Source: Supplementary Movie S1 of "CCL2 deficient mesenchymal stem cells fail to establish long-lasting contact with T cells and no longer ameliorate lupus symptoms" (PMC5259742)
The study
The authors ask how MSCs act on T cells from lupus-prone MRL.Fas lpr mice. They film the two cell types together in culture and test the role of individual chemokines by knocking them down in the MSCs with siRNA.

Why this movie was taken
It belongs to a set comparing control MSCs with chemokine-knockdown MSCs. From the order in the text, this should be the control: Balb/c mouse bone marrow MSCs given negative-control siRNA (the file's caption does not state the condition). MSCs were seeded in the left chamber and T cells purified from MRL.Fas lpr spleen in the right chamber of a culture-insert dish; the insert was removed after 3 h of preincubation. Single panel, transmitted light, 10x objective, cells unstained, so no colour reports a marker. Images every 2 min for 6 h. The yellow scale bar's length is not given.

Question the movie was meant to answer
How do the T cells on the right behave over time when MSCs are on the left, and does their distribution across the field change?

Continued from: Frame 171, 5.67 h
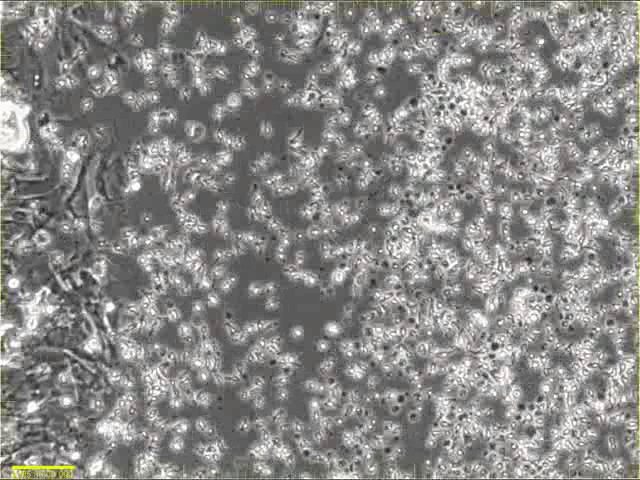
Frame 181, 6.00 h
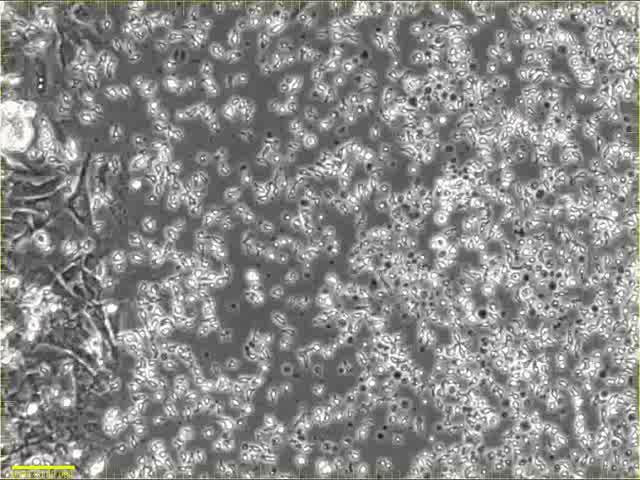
The T cells end the six hours spread from reservoir to stroma, still exchanging places rather than settling. Beside the lower MSC margin they pack into a rounded clump by 5.90 h, which opens by 5.93 h and becomes separate crawlers by 6.00 h, though the strip stays well populated. Occupancy that outlasts any one grouping supports slowing or brief contact near MSCs over firm capture. The stretch below the upper MSCs remains sparse, so any effect is partly local.

In mid-gap, the large lower clearing survives to 5.83 h, then narrows and breaks up as T cells enter, while bare dish opens lower down. Mid-gap therefore catches up: at 6.00 h the MSC strip and the two bands in front of it each hold about 65 to 75 cells, so the excess beside the MSCs is fading as the gap fills. The reservoir stays densest, although the sharper last image exaggerates how separate its cells are.

The MSC margin has barely advanced, so T cells closed the gap. Reservoir-fed crawling, perhaps helped by a weak current, could explain much of this; chemokine guidance is plausible but needs cell tracking and comparison with the knockdown cultures.

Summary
T cells crawl out of a dense reservoir, cross bare dish and crowd beside a nearly stationary MSC sheet. At 0.00 h only a sparse fringe of T cells is in view. Entry accelerates after about 0.4 h, when the share of T-cell steps pointing toward the MSCs rises from half to about three quarters; pioneers arrive at about 1.1–1.2 h. From 2.4 h the strip beside the MSCs at times holds more cells than the dish just in front, and from about 3.3 h usually does (about 62 against 43 at 3.60 h, 74 against 56 at 5.07 h). By 6.00 h mid-gap has caught up. Files, clumps and clearings dissolve within minutes throughout, so this excess is made of changing cells, which suits slowing or brief contact better than capture. T cells step about one cell length in 4 min in varied directions, so they crawl actively. However, loose dark bodies, probably dead cells, also move almost only toward the MSCs, while attached ones stay. A weak current or pushing by the crowd may therefore add to the T cells' bias.

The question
The distribution changes strongly: T cells in view rise several-fold and occupy most of the gap up to the MSCs, while the MSC margin does not advance. Compare 0.00 h (sparse fringe), 2.67 h (dense reservoir, scattered cells at the MSCs), 5.07 h (crowded margin, sparser mid-gap) and 6.00 h (cells across the field). In two sibling movies (S2 and S3) that start with a similar number of cells in view, the gap stays mostly bare and fewer than ten cells lie beside the MSCs at the end. That contrast fits MSC attraction in this culture. Their conditions are not stated in the files, though, T-cell reservoirs outside the field may differ, and loose bodies there show no steady drift toward the MSCs. In a similar assay, MSCs attract B cells through CXCL10 (PMC7077055). Showing chemokine guidance here requires tracked directionality corrected for drift, a culture without MSCs and labelled knockdown replicates.

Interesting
First, loose dark bodies travel with the T cells. One granular cell starts in the T-cell area, moves obliquely toward the MSCs for nearly 5 h and then stops a short distance in front of them, even though it begins untouched by T cells. It may crawl, but the shared direction of other dark bodies suggests a current left by insert removal or uneven warming. High confidence in the motion, low in its cause; add inert beads to every condition.

Second, marginal MSCs withdraw broad, thin lamellae between about 1.3 and 2.7 h, as T cells arrive, leaving narrower, cord-like processes. T-cell contact, secreted signals or recovery after insert removal might cause this. Moderate confidence in the shape change, low in its cause; film labelled MSCs without T cells and with T-cell-conditioned medium.

Third, T cells crowd beside the MSCs while mid-gap stays sparser, most strongly along the lower border, and the difference fades by 6.00 h. Slowing or adhesion near the stroma, a chemokine gradient that weakens, or drift against the sheet could each explain it. High confidence in the pattern, low in its cause; map dwell times across replicate cultures, then stain for chemokines and ICAM-1/VCAM-1.

